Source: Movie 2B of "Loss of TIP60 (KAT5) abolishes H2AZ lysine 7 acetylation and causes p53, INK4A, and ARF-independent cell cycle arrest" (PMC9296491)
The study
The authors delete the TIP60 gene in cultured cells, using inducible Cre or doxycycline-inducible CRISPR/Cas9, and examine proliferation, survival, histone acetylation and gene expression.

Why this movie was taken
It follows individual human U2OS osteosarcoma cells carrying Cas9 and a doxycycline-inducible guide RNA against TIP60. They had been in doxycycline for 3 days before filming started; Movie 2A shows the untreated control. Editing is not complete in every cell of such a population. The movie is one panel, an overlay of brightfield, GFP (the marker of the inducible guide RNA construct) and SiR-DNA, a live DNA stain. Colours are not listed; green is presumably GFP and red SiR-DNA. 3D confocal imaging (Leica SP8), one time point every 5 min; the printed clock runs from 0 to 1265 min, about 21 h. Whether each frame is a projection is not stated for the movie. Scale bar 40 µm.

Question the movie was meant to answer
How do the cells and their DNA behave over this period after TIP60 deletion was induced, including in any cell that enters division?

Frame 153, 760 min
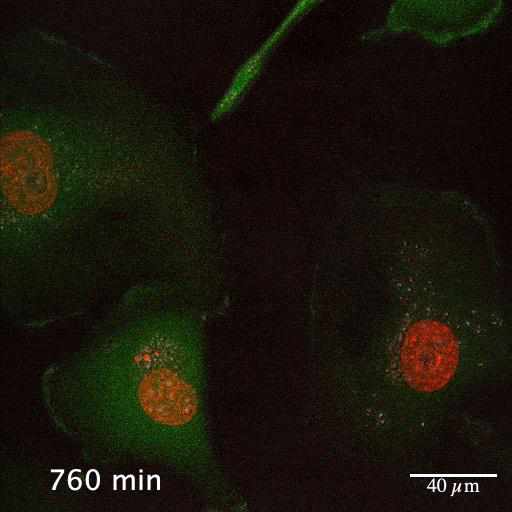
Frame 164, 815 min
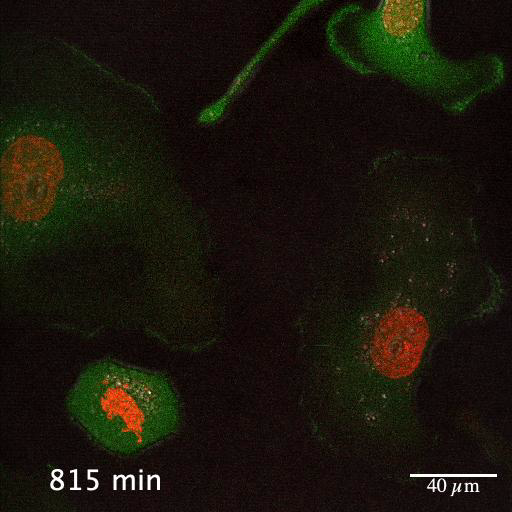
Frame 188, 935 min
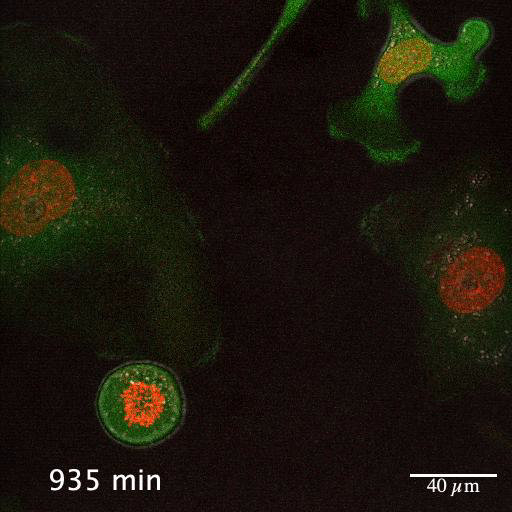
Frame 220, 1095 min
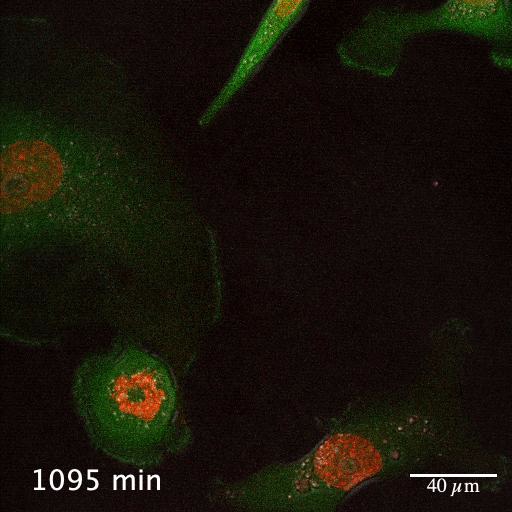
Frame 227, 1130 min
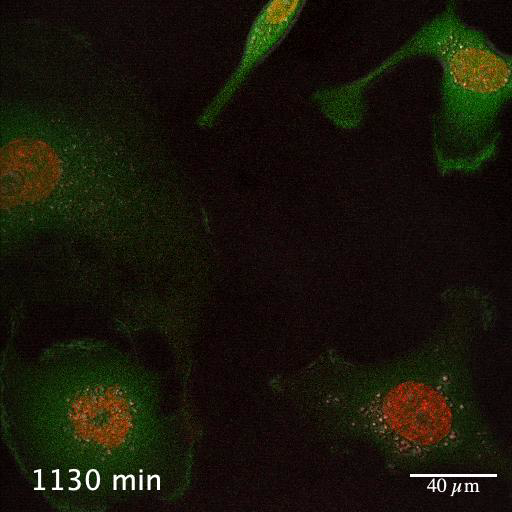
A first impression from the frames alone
Rosette stays face-on for over 4 h, suggesting a monopolar or upright spindle. Seen: in every sampled frame from about 830 to 1080 min the chromosomes form a ring or rosette and never an edge-on bar. The granules change from a one-sided cap at 815–830 min to a more even peripheral ring around a clear zone. Established: spindles in adherent cells usually lie roughly parallel to the substrate, so plates are commonly seen edge-on and tend to rock. Inference: radial symmetry this lasting fits chromosomes around one pole, or a bipolar spindle locked upright. A monopolar spindle would explain the hold, the absent furrow and the later ring with one cause.

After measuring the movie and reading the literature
Chromosomes stay in a ring, never divide
In 1 of 1 TIP60-edited cells filmed entering division, the chromosomes kept a round outline for over four hours and the cell then flattened without visibly dividing; a spindle with only one pole would fit this, but no spindle was imaged.

What would settle the spindle reading, a tubulin or centrosome stain or the raw z-stack, is not in the files, so the interpretation remains open. What can be checked is the chromosome outline.

Movie 2B contains one mitosis. In 51 of 51 frames from 830 to 1080 min that cell's chromosomes have a round outline (median aspect ratio 1.09, maximum 1.23). The proposed refutation, a plate in unsampled frames, fails. The structure is not static: it is largely a filled disc until about 965 min, after which a hole opens and centres while the disc contracts. The automatic hole measure spikes near 1075-1080 min, though the hole is visible by eye. From 1085 min the ring widens and the cell spreads with no visible furrow or second cell, leaving a pale-centred DNA mass. Granules do even out, by about 920 min, but the cell is rounding and this precedes the centred hole.

In control Movie 2A, 9 of 9 followed mitoses divide; 7 show an edge-on bar and 2 are near face-on for 15-25 min. A face-on rosette is therefore ordinary here. Persistence and outcome are unusual. Both control upright divisions show a dark out-of-focus daughter, absent here; neither shows a central hole, but neither was arrested.

Three measurements went against or failed to support a single pole. The radial-texture index overlaps control plates. Disc size fits an upright plate in a cell whose nucleus was about twice the control area. The DNA sum is too unstable: the control falls only to 0.7-0.8 of its interphase value, and the arrested cell's last value is also about 0.8 of its start. An upward anaphase without cytokinesis is thus not excluded.

I put a monopolar or collapsed spindle at 40%, an upright bipolar spindle at 30% and a multipolar or disorganised one at 25%. Tip60 RNAi in HeLa gives multipolar spindles and misalignment, which favours the last. Whether this particular cell lost TIP60 was not verified.

The paper already shows this cell in Fig 2E, doughnut-like stage included, and reports the 4 h 45 min arrest, absent plate and failed division. Monopolar arrest, slippage and toroidal nuclei are known from other settings. New here are only the frame-by-frame measurement, the late hole and the comparison with upright controls, all from one cell.

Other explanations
(a) Bipolar spindle held upright, about 30%. For: 2 of 9 control mitoses are near face-on; the disc (about 1,550 px2 against about 900) is larger in rough proportion to the larger nucleus; the contraction and ring at 1070-1090 min could be an anaphase seen from the pole. Division upward without cytokinesis, leaving two stacked DNA masses, is not excluded by a projection or by the DNA sum. Against: no tilting for 4 h, and no out-of-focus dark daughter, which both control upright divisions show (2 of 2, frames 66 and 174).

(b) Multipolar or disorganised spindle in a polyploid cell, about 25%. For: large nucleus, the paper's endoreplicating cells, and 10.8% multipolar and 29.8% misaligned metaphases after Tip60 RNAi in HeLa. Against: no multi-armed plate, one central hole.

(c) Imaging artefact or SiR-DNA/light damage, about 5%. Projection hides tilt in a thick object, so 'face-on' is not strictly shown. 9 of 9 controls in the matching movie divide.

(d) Granule change as evidence for a pole: not supported. The cell outline shrinks (about 7,400 to 5,100 px2), so rounding alone could do it, and it precedes the centred hole.

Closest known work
Nearest, opened: PMC9296491 (source), same cell and arrest, no spindle-geometry reading; and PMC9351137, Tip60 RNAi in HeLa with multipolar spindles (10.77%) and misalignment (29.8%); 32% monopolar spindles reported for CFDP1. Same: mitotic defect after TIP60 loss. Differs: fixed cells, different spindle defect.
PMC12432587 (opened): inducible 19S proteasome knockouts give arrested monopolar cells through KIF11 loss.
PMC4452773 (opened): monastrol gives monoasters and slippage.
PMC10822581 (opened): toroidal nuclei as a marker of chromosome instability, specific stimuli mostly unknown.
PMC13672370 (opened): slippage by Eg5 plus MPS1 inhibition, deformed nuclei.
PMC8394630 (abstract only): ATAT1 depletion, prometaphase arrest and monopolar spindles.
Doughnut nuclei after farnesyltransferase inhibition: recalled, not found in searches.
Left as new: frame-by-frame measurement of one published cell, and the late centred hole; the monopolar reading is a hypothesis.

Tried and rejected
Radial-arm texture: known control plates overlap, uninformative. Disc size: fits an upright plate as well. Granules as pole evidence: confounded by rounding. Movie 1C as a repeat: too coarse. Thresholded red total: unstable, 147 at 1070, 222 at 1100 and 87 at 1145 min. Fixed-disc red: the control's fall from mitotic level (169-182) to 73-105 looks like halving, but mitotic brightening inflates it; against its own interphase value it is only 0.7-0.8, so I withdraw DNA conservation as evidence.

